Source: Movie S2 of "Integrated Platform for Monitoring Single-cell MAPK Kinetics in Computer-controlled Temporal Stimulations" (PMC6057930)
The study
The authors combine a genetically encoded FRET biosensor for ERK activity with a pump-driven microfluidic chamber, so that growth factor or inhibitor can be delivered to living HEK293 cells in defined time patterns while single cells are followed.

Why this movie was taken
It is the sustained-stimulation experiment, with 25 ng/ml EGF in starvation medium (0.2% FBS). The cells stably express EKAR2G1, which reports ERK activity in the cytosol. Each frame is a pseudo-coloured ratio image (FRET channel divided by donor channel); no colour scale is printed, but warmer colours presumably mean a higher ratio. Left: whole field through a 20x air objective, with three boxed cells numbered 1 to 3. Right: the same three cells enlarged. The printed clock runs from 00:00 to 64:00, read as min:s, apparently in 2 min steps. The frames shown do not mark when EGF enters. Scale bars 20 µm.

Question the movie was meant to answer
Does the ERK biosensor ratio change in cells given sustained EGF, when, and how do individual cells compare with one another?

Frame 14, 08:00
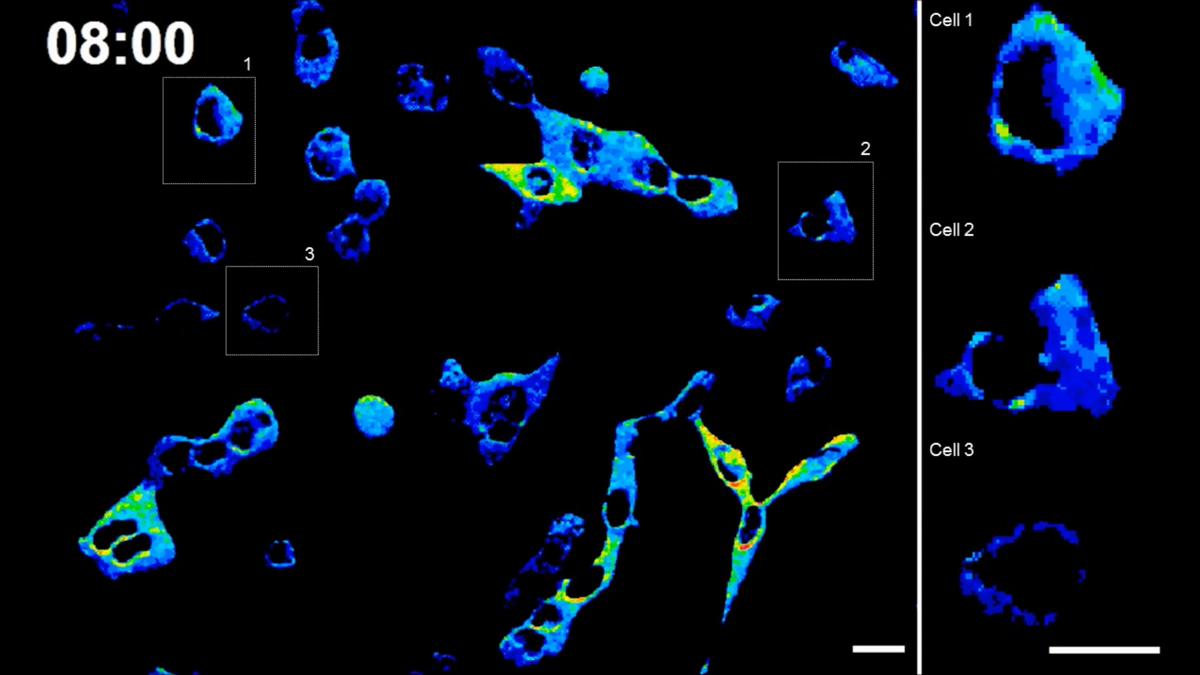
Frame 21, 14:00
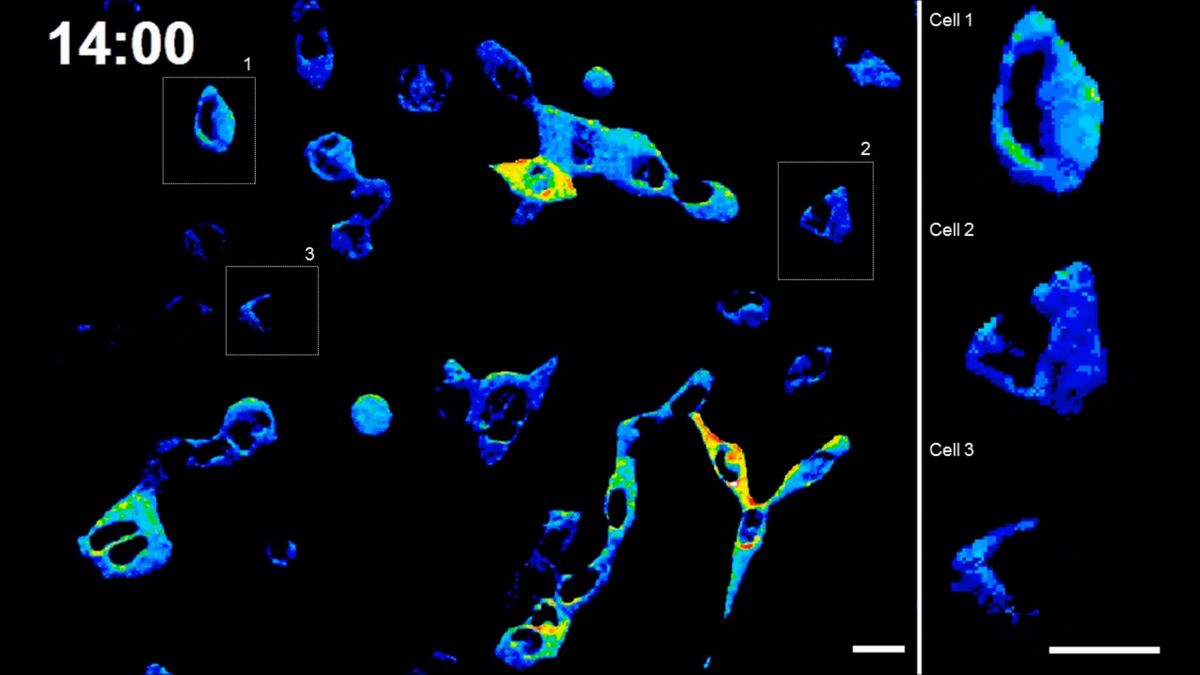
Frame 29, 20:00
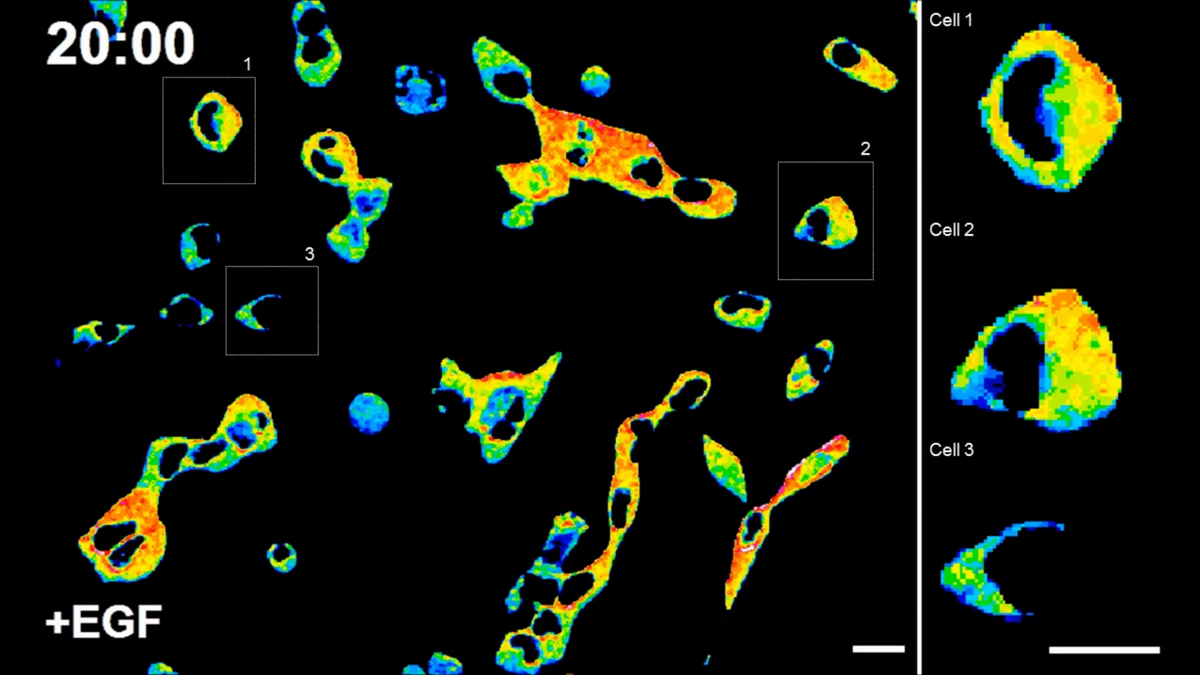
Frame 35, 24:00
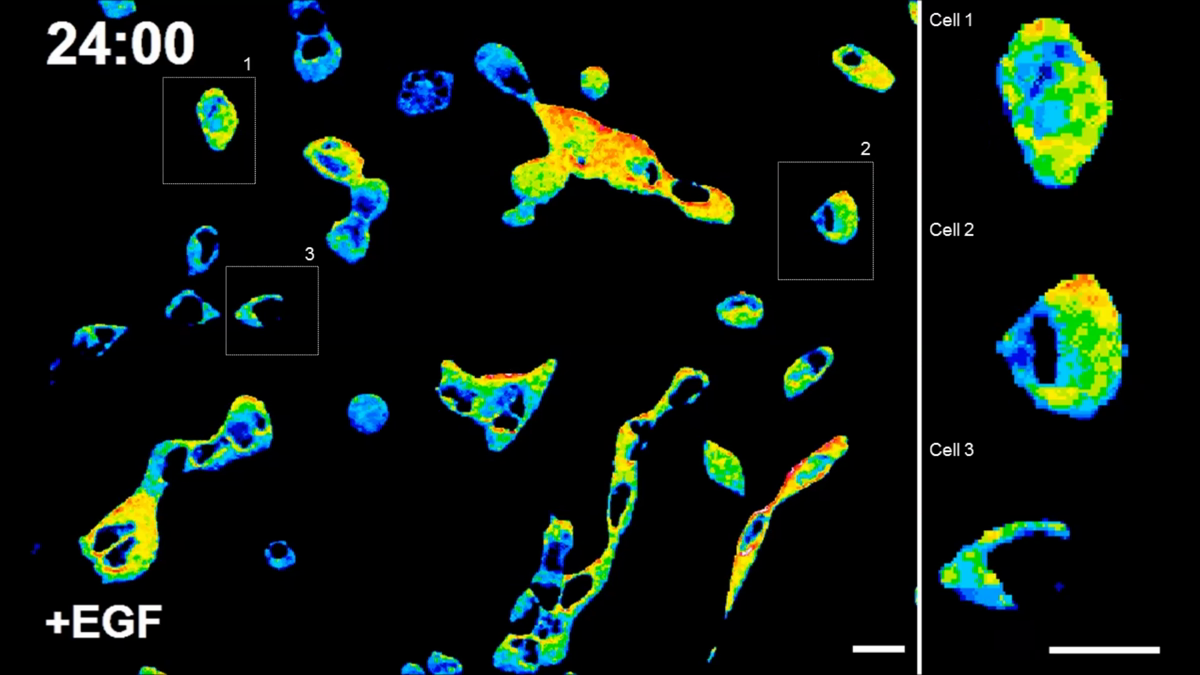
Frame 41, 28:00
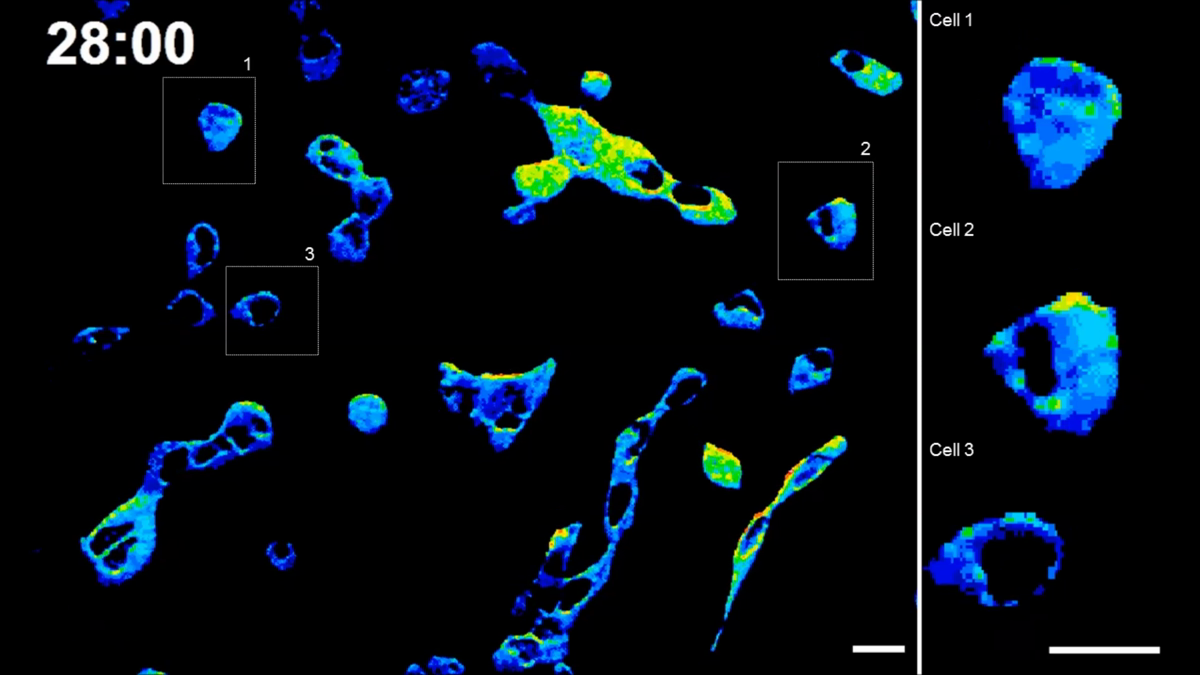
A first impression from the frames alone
Two separate cells share one sequence: ratio climbs before EGF, nuclear void fills, cell rounds, no EGF jump. Seen: both cells climb to among the highest ratios by 14:00-18:00, before the EGF mark. Their nuclear voids fill at about 16:00-20:00 and they retract or detach. At 20:00 they make no jump (the arm falls) while most neighbours rise, and both then stay rounded at an intermediate ratio. Inference: loss of the nuclear void in a cell whose sensor is kept out of the nucleus could mark nuclear envelope breakdown, so mitotic entry would explain filling, rounding and EGF unresponsiveness together. The early climb could be real ERK activity, or phosphorylation of the sensor's proline-directed site by another such kinase, for example CDK1. Against mitosis: neither cell divides by 64:00. Detachment, death, thicker overlying cytoplasm or focus change remain possible.

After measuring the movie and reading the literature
Sensor signal climbs before some cells round up
In three of four human kidney cells seen rounding up, the ERK sensor reading climbed without a fresh growth-factor signal around the time the dark nucleus filled; this may be cells entering division, where a division kinase is known to affect such sensors, but none was seen to divide and no DNA marker was used.

No test here can prove mitosis: there is no DNA marker, no inhibitor during rounding, and 0 of 4 rounding cells divides before the movies end. What follows is a seen sequence with an untested cause.

Two cells behave broadly as the first reader said. Before EGF the compact cell and the upper-left arm of the branched group climb by 0.17 to 0.20 index units while the field is flat (median -0.016, spread 0.039). The arm's dark nucleus fills between 18:00 and 20:00 and stays filled; the cell detaches, shrinks and rounds. The compact cell fills more slowly and starts before most of its climb. At 20:00 the median window jumps by 0.31, the compact core barely moves and the arm falls.

Several measurements go against a simple reading. The compact cell was near the responders' peak, so its silence may be a ceiling. The 22:00 dip is partly frame-wide. A bottom-edge cell climbs even more without rounding. The arm lost 16% of its area during its climb, so thickening may contribute. The '+EGF' label disappears after 26:00, and MOESM2 carries it to the end and matches Figure 1C,E; this movie is therefore most likely the pulse experiment.

MOESM2 adds two cells. S:B climbs from 38 to 48 min, fills in one step at 54 min, rounds and falls, about 34 min after EGF arrived. S:A fills and rounds during its EGF response, so it does not repeat the climb or the silence. In all, 3 of 4 rounding cells climb without fresh EGF, and 2 of 4 clearly climb before an abrupt fill.

Mitotic entry is the leading explanation, at about 45%. The substrate is Cdc25C Thr48; a zebrafish ERK FRET sensor rises at M-phase entry under MEK inhibition (PMC6337290); and a corrected reporter shows ERK falling before mitosis, which favours crosstalk over real ERK. Against it, the ratio drops after filling, and a cell elsewhere stays round for about 141 min. Detachment or early death is close behind at about 33%. Optical change can fill a void reversibly, as boxed cell 1 shows.

EGF silence rests on one informative cell; another round cell responds. In the text and figures opened, the paper does not report this; Figures 3, S1 and S3 were not opened. Sensor crosstalk with mitosis is known, so this is at most a small new instance.

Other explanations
1. Stress, detachment or early death, with cytoplasm overlying or sensor leaking into the nucleus: about 33%. For: 0 of 4 divide; a MOESM5 cell stays round for its whole clock of about 141 min, long for normal mitosis; the arm detaches at the EGF switch; slow decline afterwards. Against: S:B has no switch nearby; abrupt fill in 3 of 4 (leakage could also be abrupt). No death dye was used.
2. Optical: thickening, focus or background subtraction: about 15% as the whole cause, probably contributing. For: boxed cell 1 fills at 24-28 min and reopens by 30 min (frames supplied); compact fills slowly; the arm lost 16% of its area while it climbed, so thickening is not excluded. Against: fill is one-step and lasting in arm and S:B. Raw channels are not available, so this is untested.
3. Chance pairing of basal ERK pulses with rounding: about 7%. For: the bottom-edge cell pulses without rounding; the paper reports basal oscillation; only 3 climbs are counted. Against: 3 of 4 rounding cells climb.
EGF silence as a property of round cells: not supported. One round cell (370,430) shows none, the small round cell at (602,80) rises 0.32 to 0.56 by 24 min, and S:A responded with a smaller jump (+0.11 to +0.17, median +0.31) six minutes before filling. In MOESM5 the round cell's green signal falls with U0126 (148 to 69; neighbours 157 to 98 and 153 to 104), consistent with MEK dependence, though one cell and a crude colour measure.

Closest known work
Nearest: PMC6337290 (opened, passages): zebrafish ERK FRET sensor; ratio rises before cleavage at M-phase entry and persists with MEK inhibitor, attributed to cyclin B/CDK1. Same: rise before a division-like change. Differs: embryo, division seen; the passages read have no nuclear fill or EGF test.
PMC7615346 (opened, passages): Erk-KTR responds to CDK1; cites an EKAREV redesign to remove CDK1 recognition; with a corrected reporter ERK activity falls 2-3 min before mitosis, and reporter leaks into the nucleus at envelope breakdown. Same: crosstalk and leak. Differs: translocation reporter, embryos.
PMC12706509 (opened, passages): lists EKAREN5 (Ponsioen 2021) as a modification; that paper was not found in the search and not read.
PMC6315415 (abstract only): EGFR endocytosis in mitosis; background.
Left as new: the rise, fill, fall sequence in EKAR2G1 in HEK293, in 2 to 3 cells, with mitosis unproved.

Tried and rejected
A fixed disc on boxed cell 1 missed the cell (it landed on the box line); discarded. The nuclear minimum for S:C and sustained box1 picked up edges or an open void; not used, so S:C, which compacts and stays high after EGF, is not counted. MOESM2 windows at (200-220, 40-60) with zero jump are probably clock text, not cells. Duplicate frames were removed before timing. Absolute ratios were not claimed: the movie prints no scale and Fig. 1's bar (0.8-1.2) may not apply. Rounding cells were picked by eye, not by a blind census, so 4 is a minimum. The MOESM5 round cell as a mitotic example, and a rule that round cells ignore EGF, were rejected.

